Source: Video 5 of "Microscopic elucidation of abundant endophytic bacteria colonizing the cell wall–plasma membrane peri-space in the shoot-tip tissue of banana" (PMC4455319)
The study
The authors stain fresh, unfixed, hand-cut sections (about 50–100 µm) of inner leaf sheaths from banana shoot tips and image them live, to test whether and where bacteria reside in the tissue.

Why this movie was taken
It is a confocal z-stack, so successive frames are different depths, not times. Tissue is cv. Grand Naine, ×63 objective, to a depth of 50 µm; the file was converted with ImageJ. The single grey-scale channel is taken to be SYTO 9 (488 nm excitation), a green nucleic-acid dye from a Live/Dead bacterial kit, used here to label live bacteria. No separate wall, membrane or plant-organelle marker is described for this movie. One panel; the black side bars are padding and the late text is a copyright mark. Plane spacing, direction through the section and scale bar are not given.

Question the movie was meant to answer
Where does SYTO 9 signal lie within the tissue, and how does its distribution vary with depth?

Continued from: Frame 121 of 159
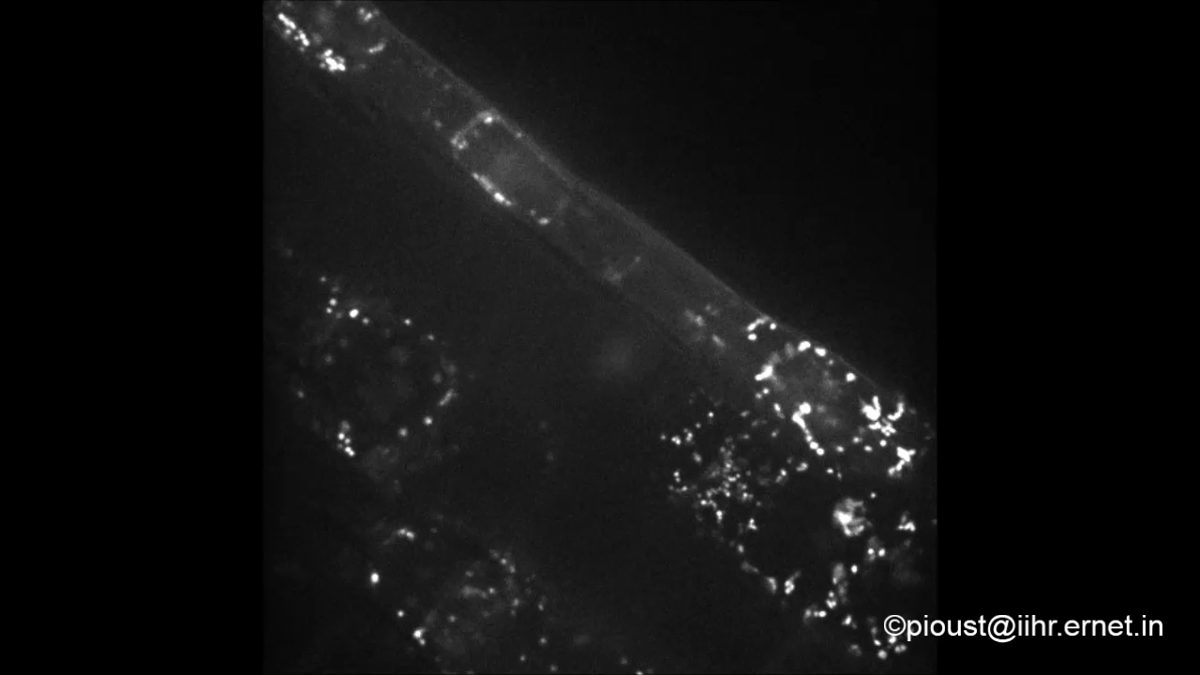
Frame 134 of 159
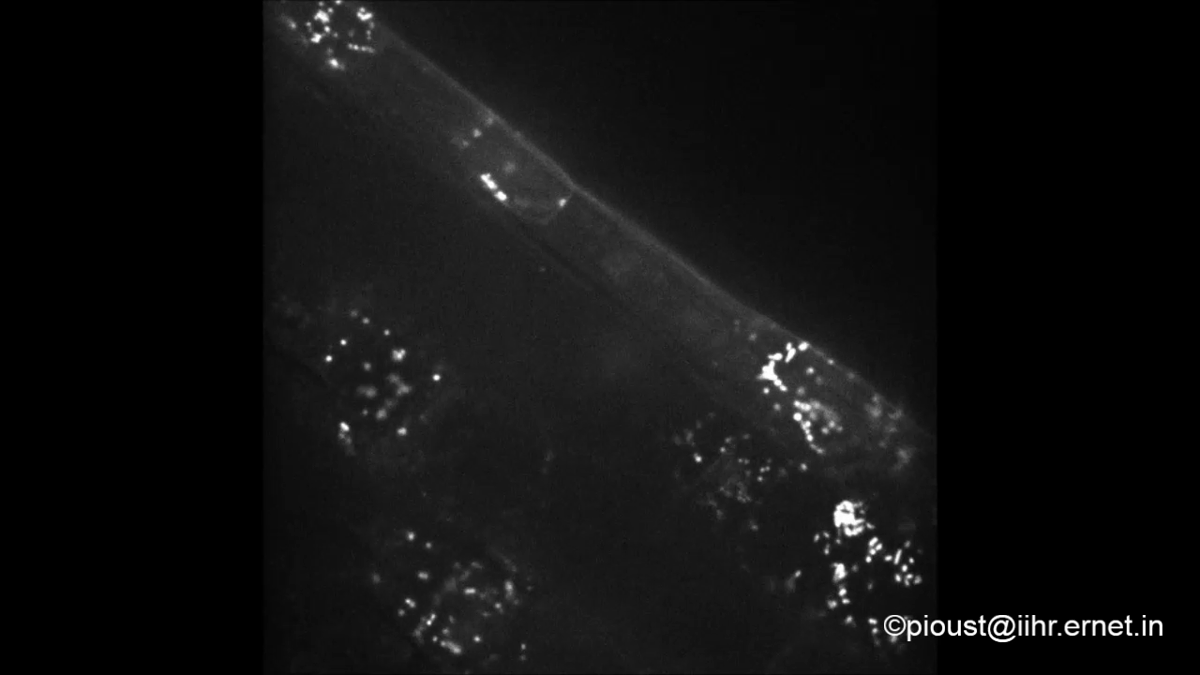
The rounded inner cell is now cut through its end: its beaded rim has given way to separate SYTO 9 bodies across its face, as I expected from a peripheral layer curving over a vacuole. Its opposite end looked much the same near the start of the sweep, so the layer closes around the dark interior at both ends. The inner cell below it and the upper-end surface cell make the same change. That fits bodies in cortical cytoplasm, though bacteria on the wall face could look similar.

The third cluster resolves into tightly packed dots and short rods, with more rods sharpening beside it. Some rods lie side by side or end to end, which could be dividing bacteria or plastids. No nucleus shows among them, although their brightness could hide a faint one.

In the surface layer, the ring loses its far side and a small clump appears beside its beaded row, while the angular cluster blurs. The upper surface cell gains a thin, curved end boundary with few dots. The neighbouring stretch now has almost none, although it was well labelled at earlier planes, so this level probably runs through its interior or past its labelled face, beneath a nearly dot-free outer edge.

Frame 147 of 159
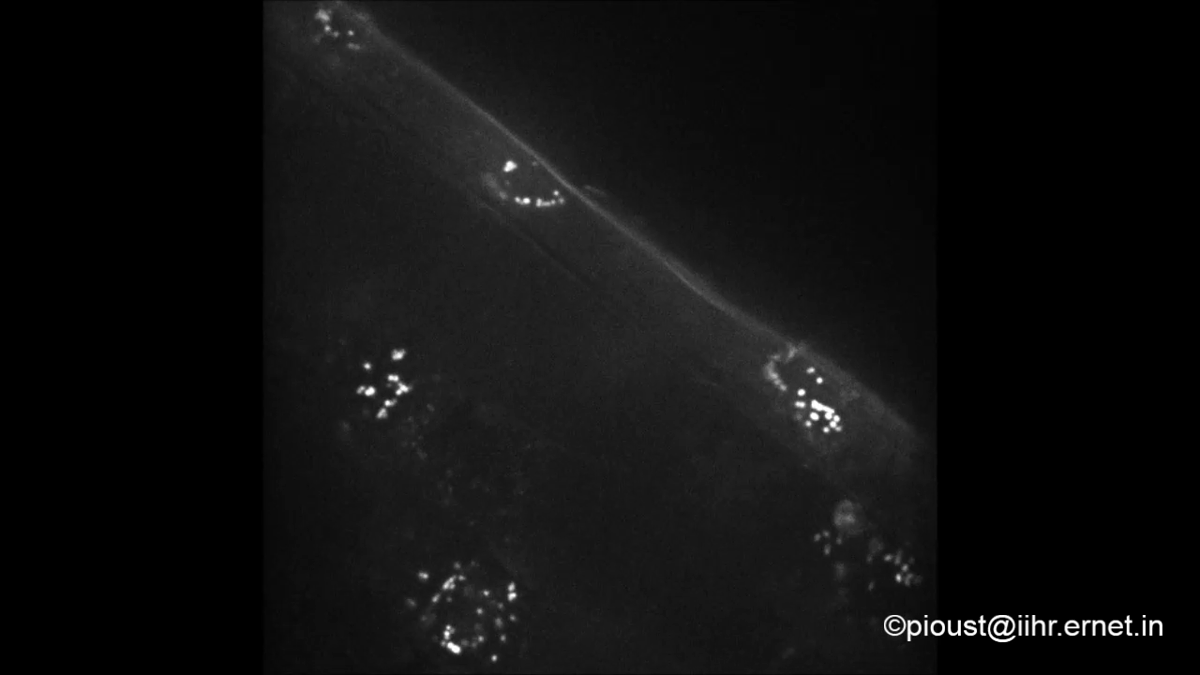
Several cells are now cut close to the ends of their peripheral layer. In the rounded inner cell, the outer SYTO 9 bodies fade while the central ones sharpen, shrinking the labelled area to a small group, as a layer doming over a vacuole should. The inner cell below is cut less close to its end: its central haze sharpens into dots within a ragged ring. Along the surface, the half-ring blurs as a tight group of rounded bodies and one elongated body comes into focus beside it, probably its floor.

In the upper surface cell, the curved end boundary gains a beaded row, so its few dots earlier reflected depth, not a lack of bodies. The third cluster fades to a smooth haze, as the other two did, so it too is a heap of limited depth, still without a resolved nucleus.

Other bodies stay bright, so these losses are not simply poor light or dye penetration. The outer edge remains nearly dot-free, which argues against heavy surface colonisation here, but plastids and bacteria remain unseparated.

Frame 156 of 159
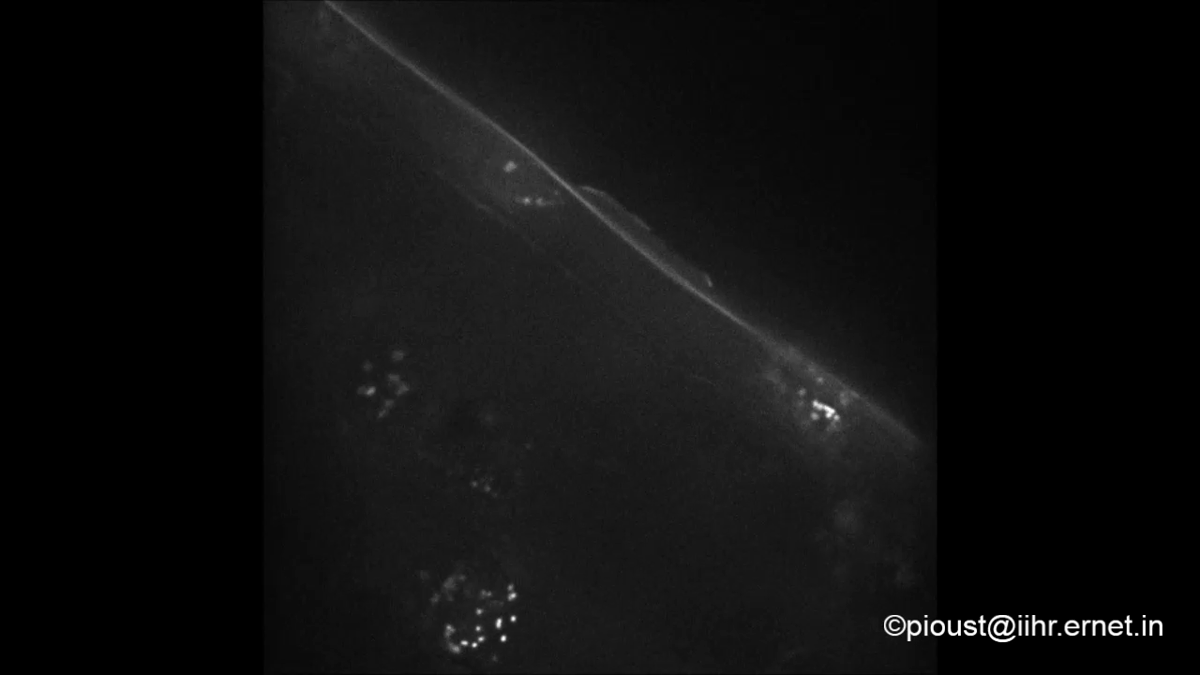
The focus is leaving the labelled ends of several cells. In the rounded inner cell, the small group of SYTO 9 bodies fades in place, as expected once focus passes its end, and the beaded row in the upper surface cell dims likewise. The upper-end cell's dots and the third cluster's haze are almost gone. The inner cell below keeps sharp bodies along one side, and the surface group narrows to a few, so these two reach farther along the sweep.

If other whole cells lay beyond these ends, they should bring new bodies into focus, yet only a few faint dots appear between the inner cells. The focus has more likely reached a cut face of the section than run out of dye or light. The tissue edge is sharper and the haze weaker than in the first planes of the sweep, and in a companion stack with printed depths the edge is sharp with few bodies near 7 µm but blurred by 40 µm. This sweep would then run from deep toward the near face, although its direction is not stated.

The outer wall or cuticle sharpens into a continuous, dot-free line, with a thin arched layer outside it, perhaps lifted cuticle. Bodies thus remain beneath the surface, but their position relative to the plasma membrane, and whether they are bacteria or organelles, stays unresolved.

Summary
These banana leaf-sheath cells appear to hold large, dark vacuoles surrounded by a thin peripheral layer, where most SYTO 9 bodies lie. Frame numbers mark depth, not time. Two isolated views (frames 1 and 6, matching the levels near frames 57 and 27) come before one steady sweep of about 35 planes from frame 10. In frames 10–57, the surface layer carries dots, rods and branched threads, while subsurface cells show beaded rows along side walls. The rounded inner cell starts as dots across its face (10–22) and opens into a ring. By frame 87, two neighbouring cells each contain a compact heap of bodies. Both heaps fade by frame 109; a third resolves at frames 121–134 and fades by 147. From 121 to 156, the rounded cell's ring becomes spots across its face, then a shrinking group, as a layer doming over a vacuole should. By 156 few bodies remain and the dot-free outer boundary is clearest, probably because focus is reaching a cut face of the section. Bodies broadly keep their places across neighbouring planes, but a z-stack cannot measure movement or growth.

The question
The movie answers this partly. It shows clearly that SYTO 9 signal is mainly peripheral: side-wall rows at frames 6–57, a ring from about 30 to 121 and a closing dome at 121–156. Signal also forms local heaps (87, 121–134). Distribution with depth mostly follows where each cell's layer is cut: a surface stretch almost empty at 115–140 carried many bodies at 55–100. The thinning by 156 is probably not a limit of dye or light, because the edge is sharper there than at the hazy start of the sweep, but the direction of the stack is not stated. Bodies lie beneath the outer boundary, arguing against heavy surface colonisation here. The movie does not show whether they are bacteria, plastids or mitochondria, or whether they lie in cytoplasm, wall or intercellular space. Evidence about the dye is mixed. Later banana work reports that SYTO 9 did not show plastids and mitochondria without permeabilisation [PMC4038436], whereas a related dye, SYTO 42, stains DNA nucleoids inside chloroplasts [PMC1847512]. SYTO 9 signal alone therefore does not establish live endophytic bacteria.

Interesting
First, three cells each show one compact heap (frames 87, 121–134), without a resolved nucleus. In companion time-lapse movies of the same study, SYTO 9 gives rounded, nucleus-like bodies with a bright, nucleolus-like core, so the dye can probably reach nuclei; here the heaps saturate and could hide a faint one. Plastids gathered around a nucleus are one explanation, as plastid–nucleus contact is common in leaf epidermis [PMC5498514]; bacterial aggregates remain possible. Confidence is low. A nuclear stain, plastid marker and bacterial 16S FISH, with probes checked against plastid and mitochondrial rRNA, would separate these.

Second, branched or chained threads are conspicuous in the surface layer up to about frame 90, whereas later planes there show mostly dots and short rods. Mitochondrial networks, plastid extensions or chained bacteria could explain this. If the sweep ends near a cut face, the threads lie farther from it, which makes cutting stress at that face a weaker explanation. I am confident of the shape difference, but not its cause. MitoTracker, plastid labelling and comparison with intact tissue would test it.

Third, the rounded inner cell is crossed from one end to the other: dots across its face, a ring, then dots again. Its bodies thus form a sparse, closed shell around a dark interior rather than lying only at cell junctions. If the field matches the companion stack that has a scale bar, this cell is about 25 µm across and most bodies look about 0.8 µm wide, broadened by the optics. That is small for whole plastids, but suits bacteria or organelle nucleoids. The shell is clear; which side of the plasma membrane it lies on is not. Plasmolysis with a membrane dye would show whether bodies withdraw with the protoplast or stay at the wall.

